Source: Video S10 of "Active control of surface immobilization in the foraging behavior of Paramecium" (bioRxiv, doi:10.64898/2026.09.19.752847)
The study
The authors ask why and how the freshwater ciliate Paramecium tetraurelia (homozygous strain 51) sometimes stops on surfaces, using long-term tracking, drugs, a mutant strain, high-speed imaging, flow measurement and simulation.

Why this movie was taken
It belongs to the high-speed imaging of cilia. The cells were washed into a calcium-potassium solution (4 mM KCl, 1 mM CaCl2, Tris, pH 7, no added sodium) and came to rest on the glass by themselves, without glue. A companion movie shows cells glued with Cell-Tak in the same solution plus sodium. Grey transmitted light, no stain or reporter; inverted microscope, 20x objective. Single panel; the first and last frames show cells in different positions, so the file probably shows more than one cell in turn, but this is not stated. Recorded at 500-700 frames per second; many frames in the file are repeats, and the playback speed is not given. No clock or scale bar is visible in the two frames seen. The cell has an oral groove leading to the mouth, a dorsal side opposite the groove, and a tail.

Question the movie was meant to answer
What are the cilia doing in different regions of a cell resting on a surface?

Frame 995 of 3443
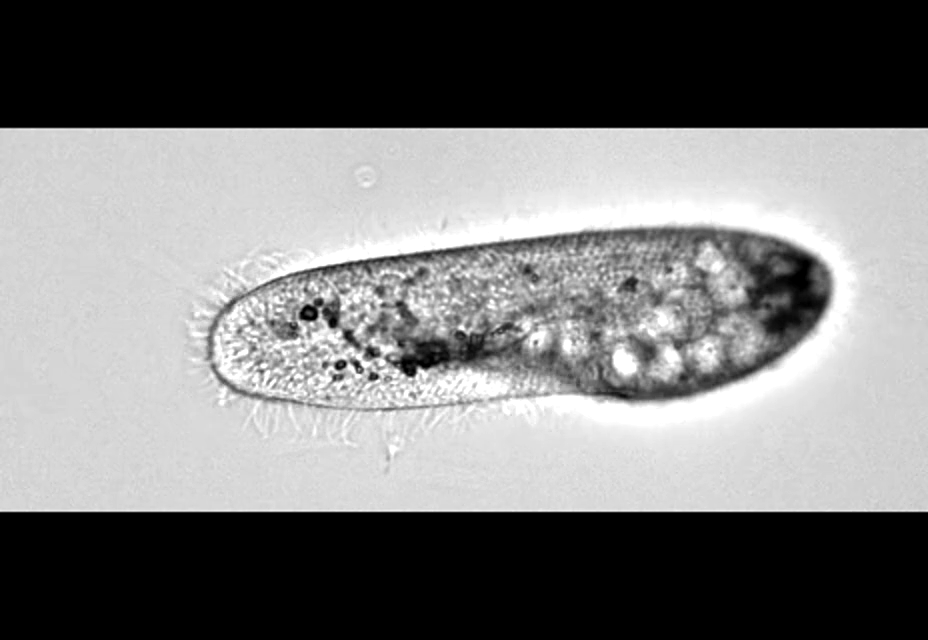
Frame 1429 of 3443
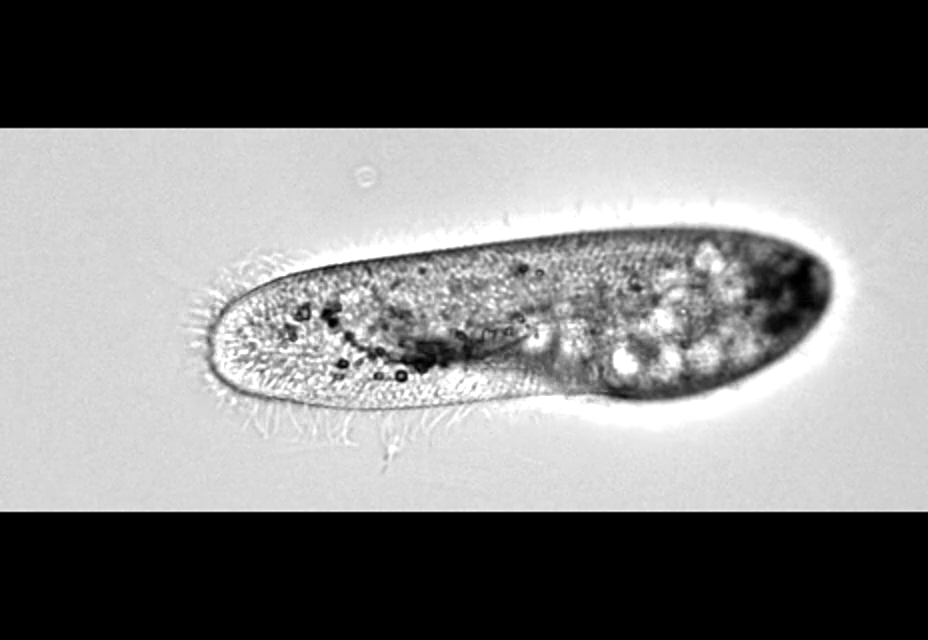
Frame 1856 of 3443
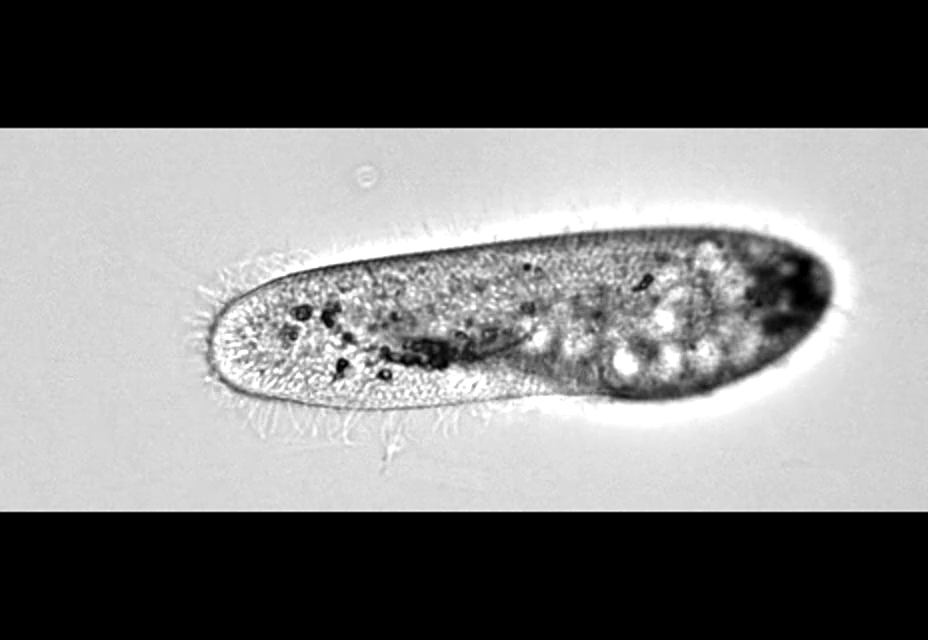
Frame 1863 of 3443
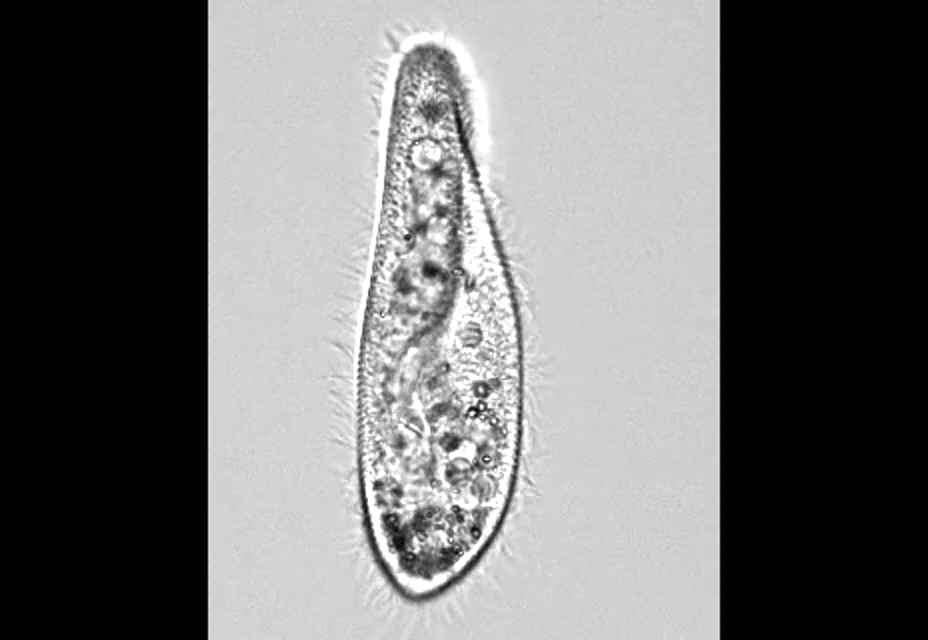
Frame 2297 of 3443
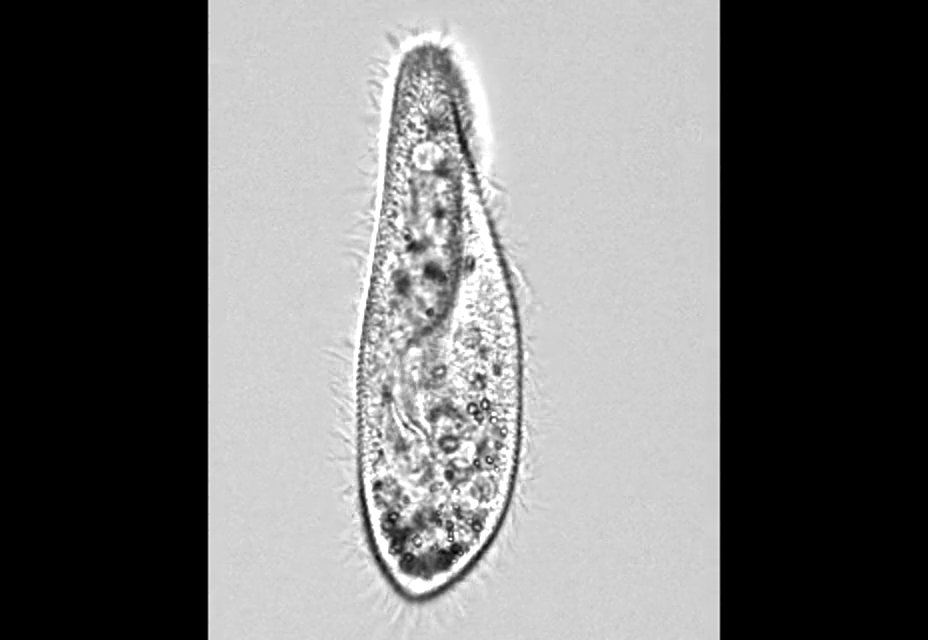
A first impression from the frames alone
A short, fixed border separates fully beating from nearly still cilia. Seen in frames: in cell two the tip cilia flip between a spread fringe and a band pressed along the edge, while the adjacent shoulder cilia keep nearly the same places and curves. In cell four a bundle sweeps the tip while tufts just behind it on the opposite flank stay put. The border did not visibly move in either cell. Older descriptions already report active oral and quiet body cilia at rest, so the split itself is not new. What remains unexplained is how abrupt it is: a voltage shared by the whole cell cannot alone still one cilium and spare its neighbour. Inference: contact with glass, local calcium or cyclic nucleotide levels, or a difference between ciliary rows could set the border.

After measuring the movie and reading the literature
Still cilia begin where the feeding-groove field ends
In two resting Paramecium cells, the change from strongly beating to nearly still cilia at the front stays in one place and lies near the edge of the feeding-groove rhythm, but motion fades over several cilia rather than stopping at one, so it is probably the known division between two kinds of cilia.

A resting Paramecium keeps its feeding cilia working while much of the body coat goes quiet. The finding asks why strongly beating cilia at the front tip sit beside nearly still ones, with a short, fixed border.

Some tests could not be run: single cilia and ciliary rows are not resolved, and contact with glass was not imaged. The cause is therefore inferred.

The contrast and its fixed position hold in both named cells, 2 of 2. With each clip split into quarters, the border's half-maximum moved about 1 µm or less. Kymographs show beating at the tip and unmoving traces on the flank.

The shortness does not hold for total motion on any of the three sides measured. It fades over about 20 µm in cell two and 10 µm in cell four; only the groove's rhythm ends within a few micrometres, on two of those three sides. That meets the reader's own test for refutation, a gradual fall across many cilia. Clipped halos hide much of the rim, worst in cell four.

The likeliest reading is anatomical. The beating tip has the groove's frequency in 2 of 2 cells, and the authors' maps show the groove field reaching the tip. A frequency edge appears in 3 of 3 resting rims measured. Against it, cell three has that edge without a quieter dorsal rim, and cell two keeps moving past the rhythm's drop. Frequency edge and stillness are thus not one line, and I hold the reading at 70%.

The glued cells do not give a clean negative. One has a face border 5-9 µm wide, against about 4 and 1.4 µm in two resting cells, and 2 of 2 usable rims have quiet stretches, though cilia there are not clearly resolved. Either the border belongs to the cell's fixed layout, or focus and glue hide cilia. Contact remains a rival, since the front end lies nearest the glass, although the authors report still cilia away from it.

The source paper already shows strong oral beating, still dorsal cilia and sharply divided frequency maps, and discusses differing oral and locomotor cilia. The nearest earlier account opened is a review describing resting cells as quiet except for the oral cilia. What is left is a width and a stability for the border in two cells. Full-rate, unsaturated imaging of single cilia would show whether those nearest the field are partly inhibited or merely shaken. Interest is low.

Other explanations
1. Glass contact sets the border, about 10%. For: contact stalling is inferred in sliding P. caudatum, and the front end is the part nearest the glass in resting cells. Against: the authors report still cilia not touching glass, and a 6 µm gap below the body. Not imaged in cells 2 and 4.
2. A calcium or cyclic-nucleotide gradient within one ciliary population, about 12%. For: gradual fall over 10-23 µm and the intermediate zone. Against: the oral rhythm ends faster than the total motion; passive shaking could give the rest. No messenger was imaged.
3. Clipping, focus or missing cilia make the edge, about 8% as the main cause and contributory in cell 4. For; glued cells also show quiet rim stretches without clearly resolved cilia. Against: resolved, unsaturated still cilia on the lower flank of cell 2.
The first reader's point that one voltage cannot still one cilium and spare its neighbour does not hold if neighbours differ in type; that they do differ at this exact border is inferred.

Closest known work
Nearest: PMC8208649 (passages read). It states that in thigmotaxis the cilia in contact are immobilized and all others are quiet or quivering except the strongly beating oral cilia. Same split; no border width or stability.
PMC6284593 (passages read): sliding P. caudatum, little flow near glass, stalling by contact inferred; differs in cause and behaviour.
PMC6813674 (passages read): oral and somatic cilia respond differently to viscosity; not resting cells.
PMC9946239 (passages read): notes oral/locomotor heterogeneity and spatially varying frequency; avoiding reaction.
Left as new: only the width and stability numbers in two cells. Jennings's originals were seen only through reviews.

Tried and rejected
Automatic rim statistics were not a usable S10/S11 control: debris bent two S11 contours. They gave still, textured rim fractions of 0.26 and 0.23 in S11 clips 2 and 3 against 0.22 in S10-2, which runs against absence in glued cells but may be debris. Hand-traced rims replaced them; S11-3 failed there because its noise patch lay in the black border, and S11-1 and S11-4 were not traced. The oral frequency chosen for S11 in a check (0.042-0.060) is not trusted, so no frequency edge is claimed for glued rims. Converting to hertz was abandoned: mouth and groove gave inconsistent rates in cell 3 and cell 1 looks aliased; the 0.486 peak in cell 2 may be an alias or harmonic. My earlier statement that no still rim was seen in glued cells is withdrawn.

